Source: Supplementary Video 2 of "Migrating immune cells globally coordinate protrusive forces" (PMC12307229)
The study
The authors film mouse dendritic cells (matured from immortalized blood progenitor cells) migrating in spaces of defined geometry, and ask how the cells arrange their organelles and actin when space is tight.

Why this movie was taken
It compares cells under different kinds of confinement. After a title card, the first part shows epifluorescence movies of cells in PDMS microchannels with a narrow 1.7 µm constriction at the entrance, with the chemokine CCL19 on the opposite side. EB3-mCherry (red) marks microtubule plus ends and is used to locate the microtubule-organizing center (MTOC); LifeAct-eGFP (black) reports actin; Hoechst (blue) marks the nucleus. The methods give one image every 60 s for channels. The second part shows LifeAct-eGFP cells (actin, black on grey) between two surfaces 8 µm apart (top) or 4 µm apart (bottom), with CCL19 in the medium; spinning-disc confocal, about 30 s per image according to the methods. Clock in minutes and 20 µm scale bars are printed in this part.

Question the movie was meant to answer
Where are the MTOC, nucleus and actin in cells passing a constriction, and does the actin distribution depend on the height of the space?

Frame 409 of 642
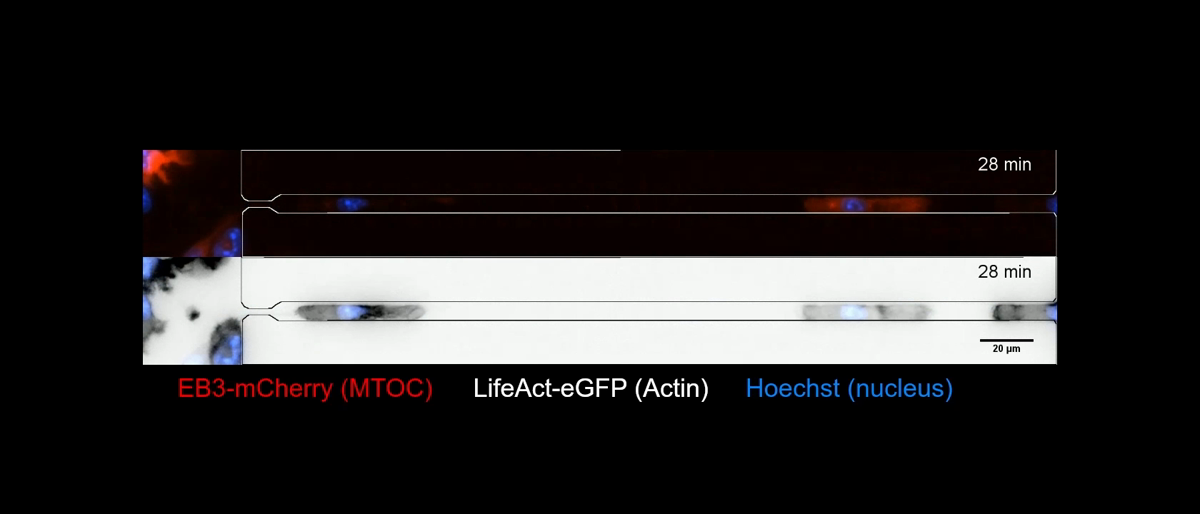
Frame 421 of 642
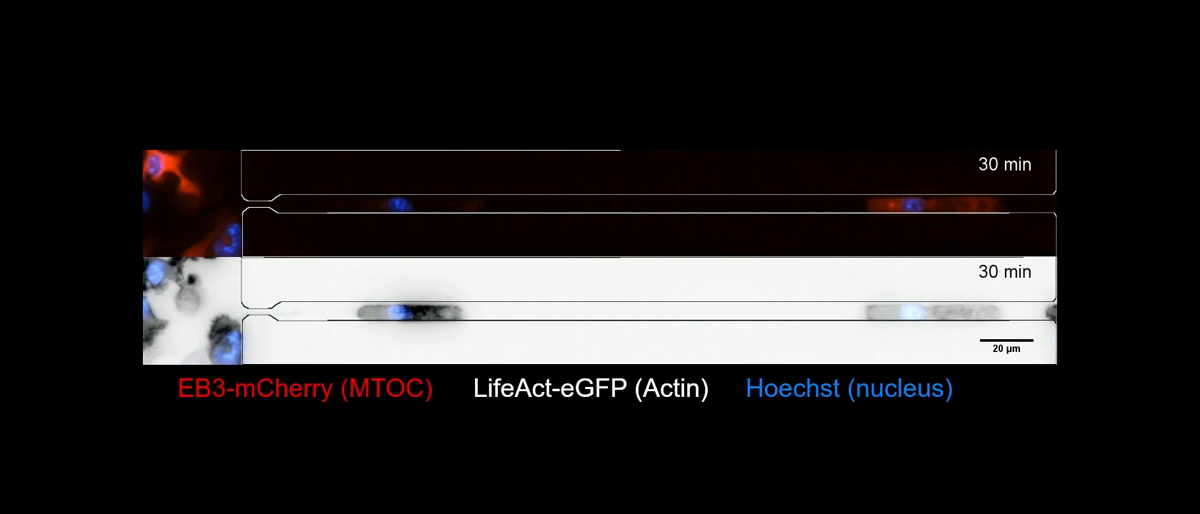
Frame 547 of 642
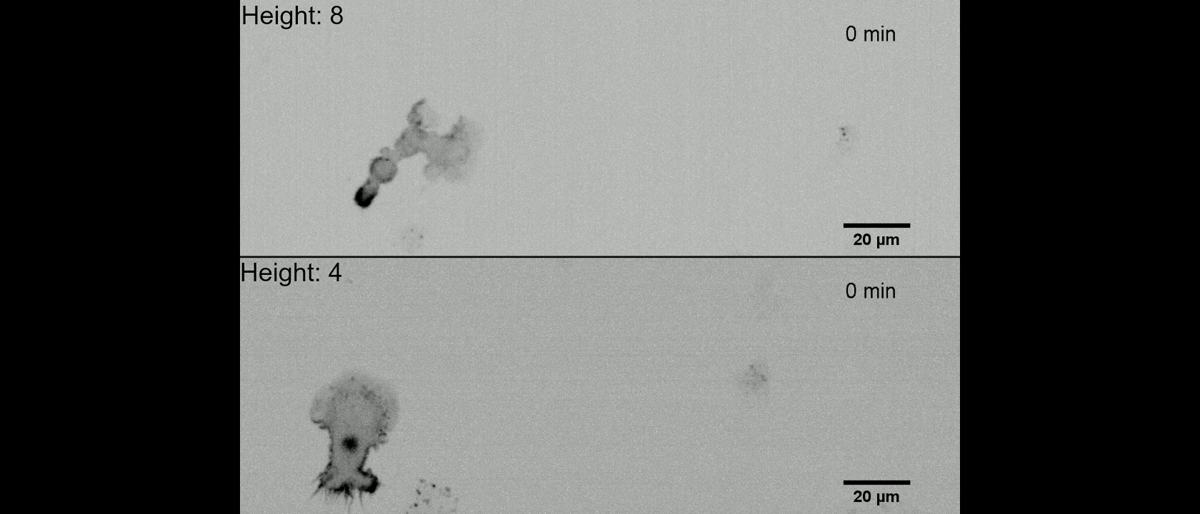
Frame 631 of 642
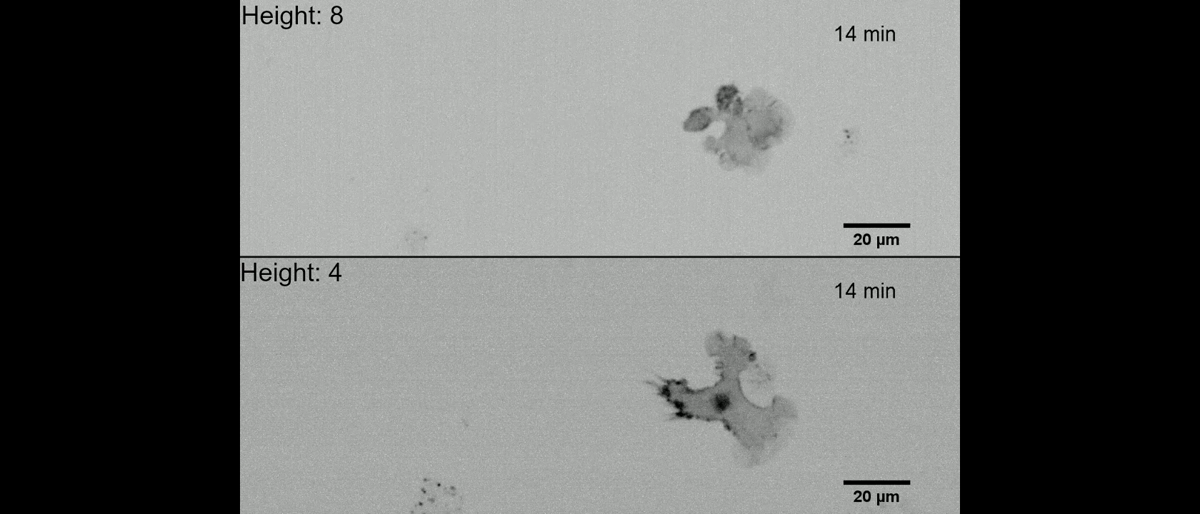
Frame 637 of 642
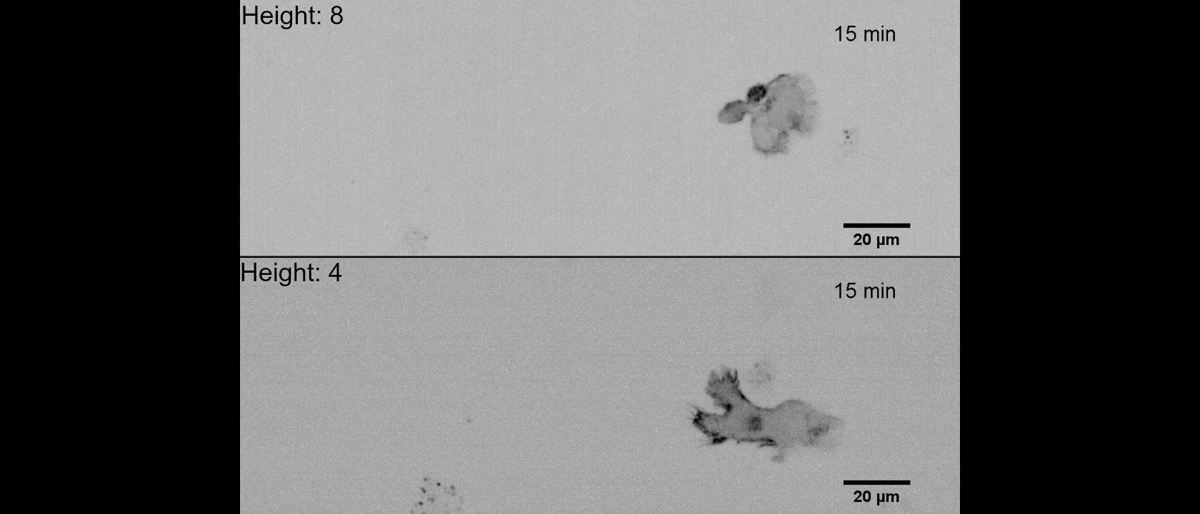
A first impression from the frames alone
The central actin focus dims around the times when competing lobes form or are resolved. Seen: the focus keeps its place in the cell body but fades at 8, 13 and 15 min, recovering within about a minute the first two times. The 8 min dip falls between two lobes extending in opposite directions (7 min) and one of them retracting (9 min). The 13 min dip precedes a new branching (14 min), and the 15 min dip accompanies commitment to one lobe. Inference: the central pool and the protrusions may compete for actin monomer or Arp2/3, so a turning decision would temporarily drain the centre. Alternatively, the focus follows an organelle that moves out of the confocal section. The background predicts a pool but not intermittent strength tied to steering. Three dips in one cell make this suggestive only.

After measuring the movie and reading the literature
Central actin spot dims and recovers within minutes
In one squeezed immune cell, the actin spot in the middle loses about half its contrast at three times and recovers after the first two, but the dips do not line up measurably with the cell choosing between lobes, and the paper already reports that central and front actin trade off.

What could not be tested comes first. The movie has one 4 µm cell, one marker and about one image per minute. No volume marker, z-stack or second such cell is available, so the cause of the dimming stays open.

The dimming itself is real. The actin focus has a median contrast of 87 grey levels over the nearby cell body and falls to 48, 37 and 54 at 8, 13 and 15 min, the three times named by the first reader. It is back at 103 and 94 one image after the first two dips; the third is the last image. The first dip ends a decline that started at 5 min. Debris and background are constant and edge sharpness is kept, so exposure, bleaching and gross defocus are unlikely. Confiner cells were recorded as z-stacks, but whether the movie is a projection is unknown.

The rest of the cell changes in the opposite sense. From image to image, mean signal away from the focus rises when the focus falls (rho -0.82; -0.80 with area change held fixed). This is not clean: levels are only weakly related, summed cortex and lamella signals show nothing, and outside signal rose on entry into 2 of 3 dips only. Actin exchange, freed LifeAct probe or a changed cell thickness could each contribute.

The steering idea is not supported. None of the area or shape measures predicts contrast significantly, the dips are not at unusually branched moments (p=0.16), and the focus is brightest at 10 min with three lobes out. Pool and area change together (rho 0.55-0.64), opposite to draining into a growing front. These nulls are weak, since my measures did not recover the published anticorrelation in two Video 12 cells.

Elsewhere, 1 of 4 cells measured showed a comparable event: a Video 3 TIRF cell lost about 65% of its pool and partly recovered over minutes, with area moving the other way. Its neighbour and the two Video 12 cells did not.

The source paper makes the general point with far more data: negative correlation of central and protrusion actin in 81 cells, central intensity opposite to area and speed in 68, a rise of central actin as a lobe retracts in 24, and a fluctuating single-cell trace. Competition is proposed in its text and review file. The confiner figure, Extended Data Fig. 1d, e, shows no time course.

Verdict: a correct observation in one cell, an unsupported steering link, and a competition idea already published. All 30 s stacks of many 4 µm cells with a volume marker would decide whether the pool pulses.

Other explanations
1) Focus leaves the optical section or moves within it (about 15%). For: single marker; unknown whether the movie is a plane or a projection. Against: Methods give z-stacks with 0.4 µm steps in the confiners, the gap is 4 µm, and cortex sharpness is not reduced in dips. A local vertical shift of the pool is not excluded. 2) LifeAct probe or cell-thickness redistribution without equal F-actin change (about 12%). For: mean signal elsewhere follows area change (rho -0.85), as expected from a flattening cell, and freed probe would brighten the whole cell at once; the authors concede that LifeAct does not accurately reflect protrusion actin. Against: the opposition survives holding area fixed, and the paper sees its negative correlation with GFP-actin (Fig. 4h). 3) Steering decisions drain the pool, as first proposed (about 6%). For: all 3 dips fall near some reshaping. Against: reshaping occurs in nearly every image, 0 of the shape measures predicts contrast significantly, dips are not unusually branched (p=0.16), and the pool is brightest with three lobes. 4) Bleaching or display scaling (about 2%): pool recovers at 9, 10 and 14 min with debris and background constant.

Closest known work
PMC12307229 (source, opened) is the nearest: same pool, same cells, same trade-off and same competition idea, including lobe retraction. It differs in using agarose and pillar mazes for time traces. What is left as new is only the depth and speed of dips in one cell under a rigid 4 µm ceiling. PMC12889812 (opened, passages): zebrafish neutrophils, Cdc42/WASP central actin shifts to the leading edge when confinement is relieved; same redistribution, different cell, no minute-scale blinking in the passages read. PMC7265309 (opened, passages): competing DC protrusions resolved through microtubules, Lfc and myosin; no central pool in the passages read. PMC4796365 (opened, passages): perinuclear Arp2/3 actin in DCs in constrictions; similar structure, no lobe competition in the passages read.

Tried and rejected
Automatic brightest-blob tracking in the main movie locked on cortex at 13-15 min and was replaced by checked seeds. The step-speed correlation (0.56) came from those errors and vanished (0.02). First ROI included the black border. Ring-subtracted contrast versus ring level (-0.72) is partly built in, so raw core was used. Summed cortex and lamella signal: no relation to the pool. Non-pool total versus pool: changes -0.62, levels -0.11, so no strict conservation. Detrended area versus integrated pool r 0.54, p=0.03, against draining. Video 12 as positive control failed: LifeAct cell area r about +0.25, GFP-actin protrusion r about +0.24 at zero lag, so my single-cell nulls are weak. First Video 3 tracking failed, redone; the low first value of the right cell is likely a tracker start-up error.

